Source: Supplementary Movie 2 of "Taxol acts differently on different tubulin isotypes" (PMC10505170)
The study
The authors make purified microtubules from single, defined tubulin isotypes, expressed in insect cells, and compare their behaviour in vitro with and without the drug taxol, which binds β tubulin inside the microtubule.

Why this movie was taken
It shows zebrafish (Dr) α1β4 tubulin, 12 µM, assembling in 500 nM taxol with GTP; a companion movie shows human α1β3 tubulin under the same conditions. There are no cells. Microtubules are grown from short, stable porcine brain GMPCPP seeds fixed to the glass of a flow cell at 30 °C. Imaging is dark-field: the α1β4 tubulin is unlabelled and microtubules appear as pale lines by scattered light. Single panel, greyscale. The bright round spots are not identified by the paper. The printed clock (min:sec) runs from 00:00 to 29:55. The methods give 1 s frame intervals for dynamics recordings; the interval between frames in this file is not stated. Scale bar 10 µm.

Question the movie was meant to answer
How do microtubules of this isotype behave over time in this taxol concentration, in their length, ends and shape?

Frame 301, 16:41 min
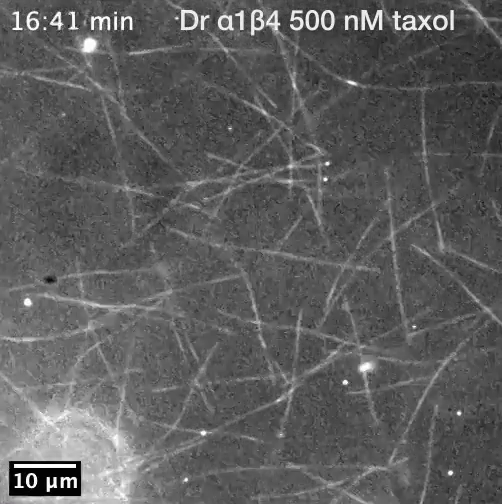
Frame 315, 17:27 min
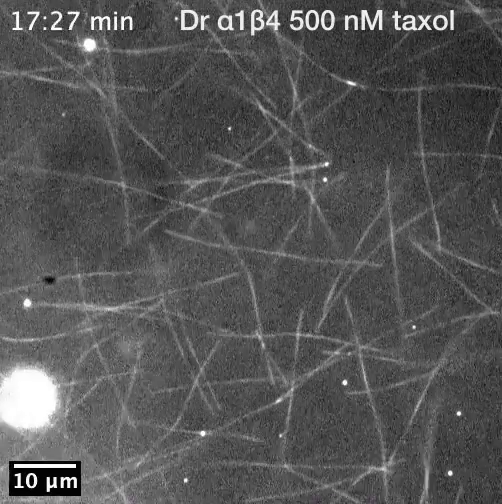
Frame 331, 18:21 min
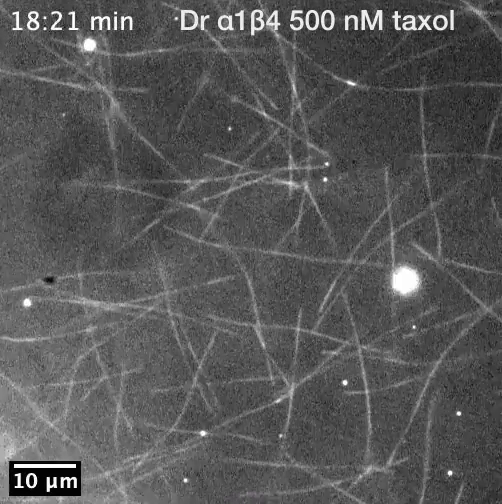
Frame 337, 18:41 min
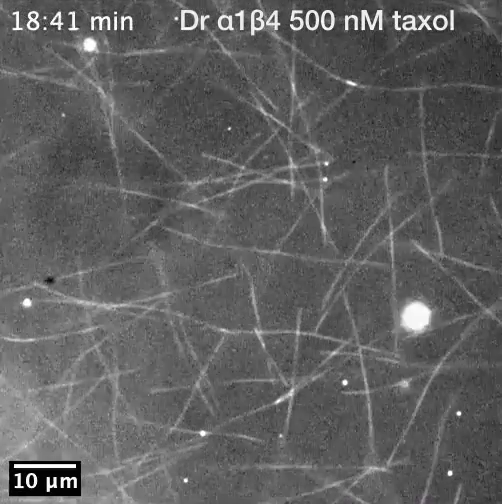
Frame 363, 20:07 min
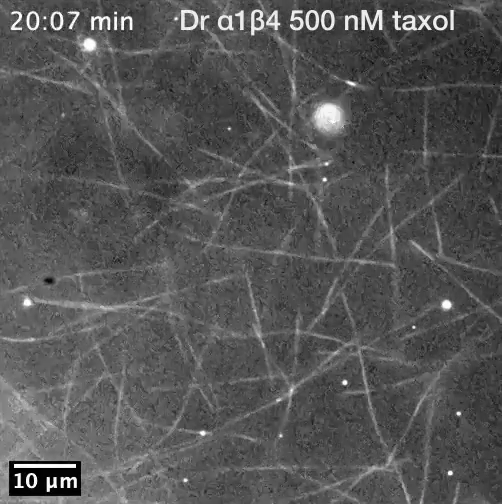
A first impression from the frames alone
A bent arm alternates between two postures and dims between them, as if turning through depth. Seen in sampled frames: the lower arm hangs on one side at 14:30–15:20, dims at 16:14–16:41, lies on the other side at 17:04–17:27, returns to the first at 17:54–18:47, dims again at 19:37, then lies on the other side from 20:07, reaching the oblique neighbour's lower end. The notes treated dimming and sideways bowing as separate focus and flexing effects. Inference: a permanently bent or weakly helical tube, held at one region, could rotate about its axis and carry its arm out of the focal plane. A lattice switching between bent states, or making and breaking contact with the neighbour, would look similar.

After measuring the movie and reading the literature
A bent microtubule arm swings round in depth
In one of ten microtubule arms measured in this movie, a long bent arm swept slowly sideways and back about one and a half times, sharp going left and blurred coming right, as if turning in depth, and then stayed beside a neighbouring microtubule.

This is one arm and one episode, and the key test is weak. Within the episode the looping is not significant against surrogates (p=0.33; p=0.10-0.14 at three heights). It becomes significant only over a longer trace that is not stationary (p~0.001).

What is seen is nevertheless clear by eye. The steep microtubule at lower right grows a free arm about 20 µm long. From about frame 276 kymographs show it fading and widening as it moves right (frames 284-300), turning sharp as it sweeps back left (304-330), and fading again as it returns right (335-365). Width excess averages 0.67 px moving left and 2.42 px moving right, and a second fit finds the same order at three heights. The first reader was right about the swings and the dimming. The pattern is different: a continuous path of about one and a half turns at roughly 160 s each, blurred in 2 of 2 rightward passes, not two postures with dimming on every crossing.

Focus drift is excluded, because stuck beads and the arm's own base stay sharp. A small image shift at frames 292-308 is much smaller than the sweep. Flow is not excluded: tracked particle steps are few and scattered, and I withdraw my earlier reading that drift opposed the arm. A particle also passes near the arm at frames 301-304.

No comparable case appears at 9 other sites in this movie, 6 in the α1β3 movie or 5 site-windows in the washout movie. One α1β3 arm shows a weak loop of the same sign (0.44 px against 2.19 px, p=0.007 uncorrected). Nothing here ties the behaviour to taxol or to the β4 isotype.

The best reading, at 0.55, is that this bent arm turned in depth. It later lay across its neighbour's end and stayed there; that it was trapped is an inference. The driver is untested. Passive swivelling, a bend migrating round a fixed lattice, and local flow or contact all remain open, and unmarked dark-field cannot separate the first two.

The source paper treats kinks as shapes that form and relax on washout; its Figure 3b stills fall outside this window. Ten searches and two further opened papers gave no report of a circulating arm. Theory of wobbling microtubules, recalled but not opened, may already predict it.

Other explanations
1. Focus or stage drift, ~0.03. Against: stuck beads and arm base keep their width. For: 1.2-1.5 px shift at f292-308.

2. Irregular slow flapping in depth, with the direction order by chance, ~0.17. For: event-only p 0.10-0.33 and a weak loop in one control arm. Against: large width difference at three heights, in the same order on both returns.

3. Local flow or passing particles as the whole cause, ~0.13. I earlier read particle drift as leftward; the step measurement does not support that. Median particle step in f284-300 is +1.1 px/frame in x (n=7, SD 9), -0.5 in f301-332 (n=11) and +2.3 in f333-368 (n=7): scattered, too few, and not against the arm's rightward moves. For: particles at f301-304. Against: the other arms sampled do not loop with it.

4. Contact with the oblique neighbour as the main cause, ~0.1. For: the arm rests there after ~f365. Against: the largest left excursion is well clear of it.

5. Fast elastic thermal bending, or jumping between two bent states, ~0.02. Against: jitter is mostly 1.2-1.5 px rms (2.2-3.1 px in f256-275, partly real slow motion) against 10-12 px slow excursions, and the path is continuous.

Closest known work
Nearest opened: PMC10505170 (source). Same: the bent, taxol-treated α1β4 microtubules. Different: kinks treated as shapes that form and relax. What is left as new: one arm whose bend appears to circulate in depth over minutes.

PMC12186500 (opened by keyword): review of structural switching in the lattice, with bend-locking, transient kinks and one-sided expansion; no slow turning of a tethered arm in the passages read.

PMC8713758 (opened by keyword): lattice defects from stabilising drugs; no relevant hit.

PMC7244531, PMC12056559 (search results only, not opened): motor-driven or simulated rotation; no motors here.

Recalled lead, not found or opened: theory of polymorphic 'wobbling' microtubules whose bend reorients at little energy cost (Mohrbach, Johner and Kulić, about 2010). If it says what I recall, this would be a possible case of a predicted behaviour.

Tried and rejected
Rejected: focus and stage drift (beads); duplicated frames; two-state switching (histogram and loop plot). Not passed: circulation within the event (p 0.33; p 0.10-0.14). Withdrawn: my claim that particle drift opposed the rightward sweep. Searched for a second case by kymograph and the same fit at 20 other site-windows: none comparable, two weak nominal hits. Not relied on: control-segment widths in a check (noisy, contaminated); bead b3 (faint); a check (no output, rewritten as). Cannot be run here: signed height, a mark on the lattice, repeat events.

